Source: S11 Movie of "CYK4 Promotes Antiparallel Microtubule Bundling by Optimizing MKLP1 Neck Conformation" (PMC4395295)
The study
Centralspindlin contains two copies of a kinesin-6 motor subunit (MKLP1; ZEN-4 in C. elegans) and two of a non-motor subunit (CYK4). The authors use high-speed atomic force microscopy (HS-AFM), FRET and in vitro reconstitution to study how the complex is arranged and how it interacts with microtubules.

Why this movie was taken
It gives additional single-molecule recordings for measuring the geometry of the complex over time. The sample is purified C. elegans protein made in bacteria, not cells: full-length ZEN-4 tagged with monomeric Azami Green (Z775mAG), co-purified with CYK-4 residues 1-120 (C120), on mica in aqueous buffer, without stain or microtubules. Orange brightness is height above the mica, not fluorescence. Three panels, A, B and C, appear to be separate recordings; A is black in the last frame. A corner triangle is blue in the first frame and red in the last (in B and C); it is an added annotation. Frame interval, scan size and height scale are in a supplementary text not available here; no clock or scale bar is visible in the two frames seen.

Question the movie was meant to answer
How are the parts of a single complex, especially its two motor domains, arranged relative to each other, and does this vary during the recording?

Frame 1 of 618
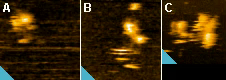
Centralspindlin is a four-chain complex that, in dividing cells, bundles antiparallel microtubules into the central spindle and helps direct cytokinesis. Two ZEN-4 chains each carry an N-terminal motor, then a neck and a coiled coil that pairs them. The CYK-4 N-terminus binds the neck, so it is well placed to influence how the two motors are held. Here C120 keeps that N-terminal region but lacks CYK-4's GAP domain, and mAG should add a globular mass at each ZEN-4 C-terminus. Without microtubules, the recording probes the complex's own geometry and flexibility, not stepping or bundling.

The molecules are on the mica, but parts of them are still mobile. In B, two tall lobes joined by a lower bridge fit neighbouring globular domains of one complex, possibly the motors, although mAG or a second molecule could look similar. Below them, protein is caught on only a few scan lines, suggesting a loosely held segment or a diffusing molecule moving faster than the scan. In A, a broad mass sits beside a small, lower one. In C, two ragged-edged masses are linked by intermittent streaks, probably a flexible or poorly anchored connection. Neither motor can yet be identified with confidence, so this frame alone does not establish their arrangement.

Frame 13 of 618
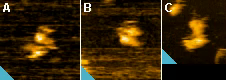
The complexes rearrange while staying on the mica, so the geometry of their parts is not rigid. In B, two globular domains stay neighbours through most of the interval, while a third, lower mass swings out to make a hook and then is lost from view; the protein ends as a compact cluster. The steady pair could be the motors held near the neck, with the third mass being mAG or the coiled-coil end, but that assignment is a guess. In A, one tall domain keeps the same offset from a faint spot on the mica, so its apparent jumps are the scan window moving and this domain is probably stuck down. Lower protein beside it shifts between a long ragged tail, a side arm and a separate peak, as expected for loosely attached parts.

In C, the larger body opens into two short arms, then draws them together into one upper lobe. The smaller mass ends clearly apart, so the link I suggested earlier was probably a transient contact or a separate mobile molecule. Thermal motion and tip or surface forces could explain all this; no microtubule stepping is involved.

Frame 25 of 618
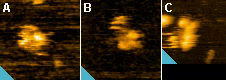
The complexes keep switching between compact and open shapes, with some neighbouring lobes staying together longer than others. In B, the compact cluster reopens: a third mass extends from it, loops back through ragged intermediate shapes, then stands off as a separate lobe beside the persistent pair. Its return makes it more likely that it had folded in rather than left, as expected for a domain on a flexible tether, though a visiting molecule is still possible.

In C, the single upper lobe splits again into two arms on a common body, and this Y shape recurs through the rest of the interval. The arms could be paired motors diverging from the neck, but two mAG tags could look similar. Streaks beside the body mark something moving faster than the scan. In A, two stacked peaks merge into one broad cluster with a single tall spot, so spacing between lobes is not fixed there either. Thermal motion on the mica, perhaps with tip forces, is enough to explain these changes.

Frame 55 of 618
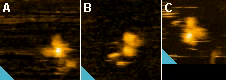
The complex in B keeps one close pair of globular domains while smaller masses roam around it, so part of its geometry is preserved and part is loose. The pair turns and changes spacing slightly but stays in contact, while the mobile material appears on different sides from one moment to the next. At several points two small masses are seen at once, including the two scan-broken ones now below the pair, so the "third mass" I described was probably often two. Two mAG tags on flexible ZEN-4 C-terminal segments would fit, leaving the pair as juxtaposed motors. This remains a guess: visiting molecules could also contribute.

In A, a round lobe separates from a ragged body and is then lost in a compact mass; the protein later shows short arms around a tall centre. It moves a little relative to the faint surface spot, but its final sideways jump is probably mostly a moved scan window. In C, the neighbouring mass briefly touches the main body and then leaves view, while the body alternates between compact and branched, suggesting flexible lobes without identifying them.

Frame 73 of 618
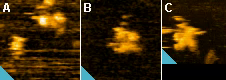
The complex in B again keeps its two globular domains together while its smaller masses change sides, which strengthens the picture of a stable pair with loosely tethered parts. The small masses leave their place below the pair and reappear beside and above it, one briefly standing off as a distinct round lobe. The complex then gathers into a ragged cluster in which the pair is hard to separate. mAG tags swinging on flexible ZEN-4 tails would fit, with the pair as motors, but this is still a guess.

In A, the main body changes from elongated to compact, then to two tall peaks joined by a lower bridge. Its large upward move is probably mostly a scan-window shift, since the surface spot moves up with it. A second body enters nearby, so visiting molecules are real in that recording and peaks there cannot safely be assigned to one complex. In C, the body repeatedly shows one lobe opposite two short legs, then spreads extra arms. Similar branching keeps returning, suggesting flexible joints driven by thermal motion, perhaps with tip drag.

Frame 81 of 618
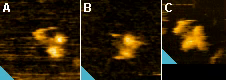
The complex in A opens into parts that can be told apart: two tall, compact domains sit close together, and a lower, curved arm reaches away from them. The separate body beside it has gone within the first few frames, so it was a visitor. The main mass then changes from broad and two-peaked to this pair with a hook, which persists across the last two frames. The tall domains could be juxtaposed motors and the arm ZEN-4 stalk or tail with mAG, but material merged from above earlier, so the arm might belong to another molecule.

In B, the gathered cluster loosens and again shows two adjoining lobes, with mobile protein caught on a few scan lines beside them. The close pair therefore probably survived the crowding. In C, the body closes up, then regains one lobe opposite two legs, while a mass lies against its side. That contact may be another transient encounter or an unfolded arm.

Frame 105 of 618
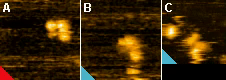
The complex in A probably loses its CYK-4 fragment during this interval, because its triangle turns red at 101. In the paper's companion recording of this complex, titled as dissociation, the same change coincides with loss of a small projection beside the motor necks, a feature missing without C120. The meaning is inferred from that match, and no departing piece can be picked out in A itself. Beforehand the hook is lost as the protein compacts and spreads. Just after the change, two tall domains touch at one end, a thin ragged strand leads away from them, and two small masses lie beyond it. That fits paired motors, ZEN-4 stalk and two mAG tags, before everything gathers into about four lobes; earlier merging still makes identities unsafe.

The complex in B keeps its two large domains as neighbours while a lower arm extends, curls and folds back, which favours a tethered part over a visitor. Early on, several smaller masses flank the pair. A thin tail then runs from its lower member, ends in a lobe that stands off, and comes into line with the pair. A ZEN-4 stalk or tail carrying mAG would fit, but more small masses than two tags could supply appear once, so fragmented scanning or another molecule may contribute.

In C, the body stretches, then branches again; a tall separate mass is finally beside it, probably another molecule.

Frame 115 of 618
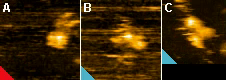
The complex in A stretches and then regathers, so its lobes are joined by an extensible link rather than held in a fixed cluster. The four-lobed mass becomes a ragged ring, then a slanting chain, and then a single round lobe tied by a thin bridge to mobile protein above. It ends as a compact mass with two adjoining peaks and a ragged arm. ZEN-4 stalk or tail could form the bridge, but a small extra mass nearby midway means a visitor may contribute.

In B, the two neighbouring domains draw together, stand apart across a narrow waist, and end in a slanting row with a third lobe. Their contact persists while their spacing and angle vary, as expected if the motors share a flexible neck, though this remains a guess.

In C, the tall neighbour meets the three-lobed body, spreads along its side, then mostly disappears. The body keeps its branches through this encounter; its taller upper lobe may retain some of the visitor.

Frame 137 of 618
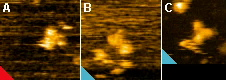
The complex in B opens and closes without its two main domains losing their connection, so their spacing looks adjustable but limited. They first lie side by side with little around them, then gather above a ragged column of mobile protein. Later they stand further apart, joined by a thin arc, and finally close up again. Motors on a flexible neck would allow this, but the arc could also be stalk. Several small masses now lie below, more than two mAG tags readily explain, so a second molecule is probably present.

In A, one tall domain stays beside a lower, elongated body, smears out, then regathers into a compact, several-peaked cluster.

In C, the upper lobe loses its extra height as a tall round mass settles nearby, so the visitor probably left rather than being retained there. A strand briefly reaches toward that mass. The body keeps its branched core while its lower leg bends sideways and becomes ragged, as expected for a mobile arm.

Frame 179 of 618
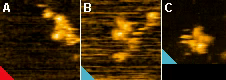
The complex in B settles into a steadier layout, with its two main domains in contact and a tapered spike projecting from the upper one. From about 151 the spike keeps nearly the same direction while the protein below changes from moment to moment, so it is held more firmly than the arms. In the paper's annotated recordings of this complex a similar short projection beside the motor necks is present with C120 and absent without it, so the spike is probably the C120-bound neck region, though this is inferred from shape. Other masses fold in or leave, giving a slanting three-lobed chain; ragged protein then trails below and a separate mass reappears to one side.

The complex in A sends lobes out from its main mass and draws them back, as expected for globular domains on flexible tethers. A round lobe first rises above the body on a thin bridge, and the bridge lengthens. Two similar round lobes then stand above a two-peaked body, before the protein contracts and reopens as a slanting chain with a ragged side arm. Two mAG tags opposite two motors would give that two-plus-two layout, but it is brief and visitors have entered this recording before.

In C, the tall neighbour loses height, touches the body's upper lobe and leaves view. The branched core persists while its lower leg curls, stretches and folds in, making that leg the most mobile part.

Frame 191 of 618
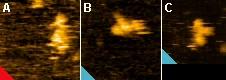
The complex in B holds its main pair together while its looser parts are drawn in. The two rounded domains first stand clear of each other at a narrow contact. The small mass below them then shifts, is briefly joined to the pair by a ragged strand, settles against the lower domain and is lost from view. The pair ends merged into one mass with a ragged side arm. A flexible ZEN-4 tail carrying mAG could fold in this way, with the motors as the pair, though the mass may simply have left.

In A, the end lobe of the slanting chain separates from the body, so I may have been wrong to count it as part of the complex. The remaining protein passes through a several-peaked cluster, an arc and an open hook before stretching into a column. A round lobe stands apart just before this, and may have rejoined it.

In C, the upper and side lobes persist while the lower leg frays; the upper lobe briefly bends, so it too is flexible.

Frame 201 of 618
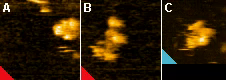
The complex in B probably loses its CYK-4 fragment here, and its two main domains then stand apart. The tapered spike on the upper domain, which I took for the C120-bound neck, is still there up to 197; the triangle turns red at 199 and the spike is no longer distinct by 201. In the paper's dissociation recording of the same complex this triangle change goes with loss of a projection beside the necks, so release of C120 is the likeliest meaning, although the small fragment is not seen leaving. At 201 two rounded lobes are joined by a low, narrow bridge, with a faint strand running on to a ragged lower mass that had already swung out below. In other work, CYK4 binding restricts the arrangement of the two motor domains [PMC7876049], so parting after its loss makes sense if the lobes are motors; a refolded arm or returning visitor could still be mistaken for one of them.

In C, the upper lobe extends sideways into a loop, retracts, then joins a broad, ragged body, so the lower leg is not always the most mobile part. A visitor may have formed the loop. In A, the column contracts and shifts to the scan edge as a rounded, several-peaked cluster, possibly cropped, so its lobes cannot be counted safely.

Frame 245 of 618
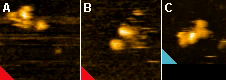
The complex in B brings its two main domains back into contact and then lets them part again, so the wide spacing seen before was one reversible state. The pair closes up, turns from side by side to stacked, and ends as two rounded lobes across a narrow gap, with only low, scan-broken protein beside them. Smaller masses stay below the pair for most of this, twice as two distinct pieces, then appear beside and above it. Two mAG tags on flexible ZEN-4 tails still fit best, with motors as the pair, but this remains a guess.

In A, the rounded cluster opens into a slanting chain of lobes and ends as a ragged body with one round lobe beside it. Its large final shift may be partly a moved scan window, since a faint surface spot shifts too.

In C, the body shrinks to a compact core while fast-moving protein streaks around it, then re-forms as a slanting, several-lobed chain. Those streaks were probably its own loosened arms, though visitors could contribute.

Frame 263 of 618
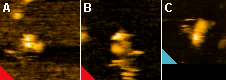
The complex in B keeps its two main domains linked while its looser protein sweeps round them, so the pair's spacing is flexible but bounded. The domains close up, part, then stack again. Two small masses flank them, and ragged protein next arcs from one domain round to the other before trailing below. mAG tags on flexible ZEN-4 tails could trace that arc, with motors as the pair, though still unproven. A mass entering at the edge is probably another molecule.

In C, the chain shortens into two joined lobes as its outer arm gives way to streaks. These stay on the arm's former side, supporting a tethered arm moving faster than the scan; the ragged mass briefly below is probably a visitor.

In A, the clustered lobes scatter, briefly resolve into two separate domains, then regroup as two tall peaks with a third beside them. The apparent downward move is probably mostly another scan-window shift, since the faint surface spot moves too. It also exposes a second body above, so the round mass there need not belong to this complex.

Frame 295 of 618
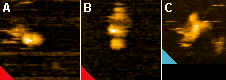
The complex in B swings an arm out and back while its two main domains stay neighbours. A continuous strand first runs from the lower domain to an end lobe, the clearest support yet for a flexible ZEN-4 stalk or tail carrying mAG. The pair then slants and restacks, and later stretches apart across ragged protein. It ends as a column of three, so the pair can no longer be picked out safely. Two extra masses lie below midway; one leaves past the edge, so at least that one was probably a visitor.

In A, one tall lobe keeps its place relative to the faint surface spot while lower protein beside it forms a chain, frays and gathers in. One domain is probably stuck to the mica, with the rest moving about it.

In C, the two-lobed body regains its side branch and holds this three-lobed core. Streaks persist on one flank until a ragged arm, joined to the body, is resolved there, which further favours a tethered arm, though a visitor passes below.

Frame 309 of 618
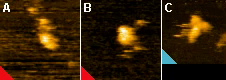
The complex in B regains its close pair, so I can correct my last note: the pair was the lower two members of that column. The third lobe moves off to one side, leaving one taller and one lower domain touching. They slant, part widely across a low bridge, then close into one compact mass, so wide spacing is again a brief, reversible state. Smaller masses sweep along the pair's flank, twice at once near the taller domain; mAG tags on flexible ZEN-4 tails would fit, with motors as the pair, but this is still a guess. A large elongated body that appears below and is then gone was a visitor.

In A, the tall body, briefly two-peaked, keeps its distance from the faint surface spot, supporting a firm attachment to mica. Lower protein beside it scatters, then extends as a chain, probably a mobile arm.

In C, the three-lobed core persists while its ragged arm dissolves into streaks, mostly on the same flank, as expected for a tethered part moving faster than the scan.

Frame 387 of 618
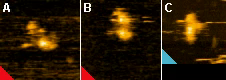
The complex in B opens along its length and repeatedly shows a clear layout: two large domains at one end, a low, ragged stalk, and two smaller masses at the other end. The large pair first parts, then touches again as a strand rises from it. The layout is clearest at about 347-353 with the pair slanted, and partly recurs after the pair spreads and regathers side by side. Juxtaposed motors joined by ZEN-4 coiled coil and tail to two smaller mAG tags would fit both sizes and order, and the paper's annotated recordings show the same order, so that assignment is now probable, though an extra mass midway may be a visitor. It ends as two tall lobes across a ragged bridge, which could be the parted pair or the tags folded in.

In A, the attachment I described gives way: by about 331 the taller domain has moved roughly its own width relative to the surface spot, then settles again. Two adjoining lobes recur while lower protein moves from below them to above, as expected for a swinging arm.

In C, the three-lobed core survives a brief loop, a fourth arm and a mass against its upper side, so these are transient contacts or flexible segments. Two end lobes with a firm side lobe between them resemble the annotated form with C120 bound: two motors, with neck and C120 at the side. Its triangle is still blue, so this is probably the intact complex.

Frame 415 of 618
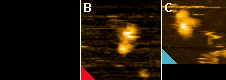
The complex in B keeps one main domain nearly fixed on the mica while its partner moves, so changes in their spacing come mainly from one mobile member. The two close up, with ragged arms on their flanks, so the wide state in my last note was probably the parted pair, not folded-in tags. A mass next appears below and then streaks beside them, fitting mAG on flexible ZEN-4 tails. The upper domain then pulls far away on a thin, ragged strand, unusually tall, before returning to a slanting, linked pair. If these are motors, their neck allows brief wide separation, but a visitor or unstable scanning could explain the extra height.

In A, the tall domain keeps its distance from the surface spot to the end of the recording, supporting firm attachment. A round lobe recurs beside it while protein on the other side frays; a large visitor enters above.

In C, the three-lobed core persists and finally compacts as streaks on its flank disappear, perhaps because the arm folds in.

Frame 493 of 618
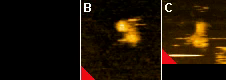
The complex in C loses its firm side lobe, which is the main change in this recording and probably marks release of the CYK-4 fragment. The three-lobed core is intact at 437. At 439-441, as the triangle turns red, tall material streaks across it; from 443 the body is a flexible string of lobes, and by about 473 it is two main lobes, often clearly separated, with ragged protein on one flank. The steady three-lobed shape does not return in this interval. The same triangle change in the paper's dissociation recording accompanies loss of a projection beside the necks, so the side lobe was probably C120 with neck, and the remaining lobes the two motors. They are spaced wider and more variably than the lobes before, which fits other work showing that CYK4 restricts the motor arrangement [PMC7876049]. The cause of release is not shown: it could be spontaneous, or the streaking body or tip force could have pulled it off. The sideways displacement is a window shift, because surrounding masses move similarly.

In B, whose triangle is already red, the two-plus-two layout returns more clearly than before. Around 447-467 two large round domains lie side by side, a thin stalk rises from between them, and two small, scan-broken masses cap it, as expected for motors, ZEN-4 coiled coil and mAG tags. The pair stacks in close contact and parts again, so proximity and separation remain reversible. The anchored domain I described was at most temporarily fixed, although the late upward shift is probably mostly scan-window movement, since a neighbouring mass rises too.

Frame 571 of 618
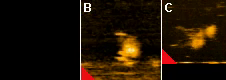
The complex in B again cycles its two main domains between contact and separation, so neither spacing is a final state. The pair turns while touching, with ragged arms reaching to one side and below, and then merges into one tall mass. It reopens as one tall domain beneath two lower ones joined by an arc, and next as two tall lobes well apart across a low bridge. It ends merged again, with small scan-broken masses above and below its flank. Motors on a flexible neck, with mAG on mobile ZEN-4 tails, still fit, but streaks across the whole scan width show unstable imaging, so momentary heights and identities are unsafe.

The complex in C stays without its firm side lobe, and its two main lobes keep moving apart and together. The upper one stands off on a thin neck, appears cut off, then rejoins, so it is probably tethered by a link too low or mobile to resolve. The two lobes later touch, and end side by side across a narrow contact. A ragged arm beside them looks like a third branch at times, but it is low, scan-broken and changes shape, unlike the earlier side lobe. The loss has therefore lasted, as expected if C120 has left and nothing replaces it; two motors on a flexible neck, with ZEN-4 tail and mAG sweeping beside them, would fit.

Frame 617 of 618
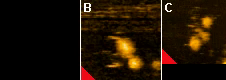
The complex in B ends with its two main domains still linked and still changing their spacing, so their arrangement is dynamic to the end. The merged mass opens into a V, then a slanting pair that closes up, parts across a low bridge and meets again at a narrow waist. Protein sweeps from one side of the upper domain to the other, leaving a thin strand there and a small scan-broken mass near the lower one. Motors on a flexible neck, with mAG on mobile ZEN-4 tails, remain the probable reading, although no domain is identified directly.

In C, two rounded lobes part, close and part again, while ragged protein lies first beside the lower lobe, then beside the upper, and finally between them with small lobes. The firm side lobe is still missing, so C now resembles B: two probable motors on a loose link, without the extra mass that I take for C120 and neck. Thermal motion, with possible tip drag, is enough to move the lobes; loss of the CYK-4 fragment would explain why they are now free to part so widely.

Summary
Centralspindlin pairs two ZEN-4 motor chains with two CYK-4 subunits, whose N-termini bind the motor neck. This recording follows ZEN-4–C120 complexes without microtubules, so it shows no stepping or bundling. No clock is visible, so times are frame numbers. The corner triangle turns red at 101 in A, 199 in B and 439 in C. The same change in the paper's dissociation recording accompanies loss of a projection beside the motor necks, so it probably marks release of C120; that meaning is inferred.

C shows the change best. A firm side lobe sits beside two end lobes until 437, then is lost through 439–443 and does not return; two main lobes remain, often well apart, to 617. In B, two main domains stay close, with a tapered spike on one from about 151; the spike is indistinct from 201, and the pair then parts and recloses to the end. In A, no clear structural change accompanies the triangle. One tall domain stays put relative to the mica in stretches but moves about its own width by 331; A ends after 405. Smaller masses, probably mAG on ZEN-4 tails, sweep around throughout, and thermal motion with possible tip drag is enough to move them.

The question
The arrangement varies, and in B and C it changes when C120 probably leaves. Before that, two large domains, probably the motors, usually touch beside an extra mass: the side lobe in C (to 437) and the spike in B (151–197). Afterwards they alternate between contact and wide separation (B: 201, 245, 309, 557, 617; C: 509, 571, 617). The typical spacing of the two tallest peaks is about a third greater in C and about a fifth greater in B, though those peaks need not always be the motors. A shows no such shift, but its lobes are the hardest to identify. The clearest full layout is in B at 347–353 and especially 447–467: two motors, a stalk and two small mAG masses. Nothing is identified directly, visitors intrude, and without scale or timing I cannot give distances in nanometres or rates.

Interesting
1. Loss of the side lobe in C, and of the spike in B, is followed by wider motor excursions. C120 probably holds the motors in a restricted arrangement, as other work reports for CYK4 [PMC7876049], which could favour crosslinking two microtubules over binding one with both motors. Confidence: moderate for the link in C, lower in B, low for function here. Tip force or a passing molecule could have caused the release. Test: add excess free C120 and see whether the compact form lasts longer or returns, at several tip forces.

2. The peripheral masses in B and the flank arm in C move faster than the scan, yet keep returning. The ZEN-4 C-terminal region may be a flexible tether, perhaps widening the reach of tail-bound partners. Confidence: moderate; visitors contribute. Test: image untagged or tail-truncated protein, sparsely adsorbed.

3. Separate bodies approach or touch complexes and leave (A by 75; C by 137 and 179). This could reflect weak self-association, relevant to known centralspindlin clustering, or chance collisions on the mica. Confidence: low. Test: measure contact lifetimes against concentration and salt, with an unrelated protein as control, and check association in solution by mass photometry.

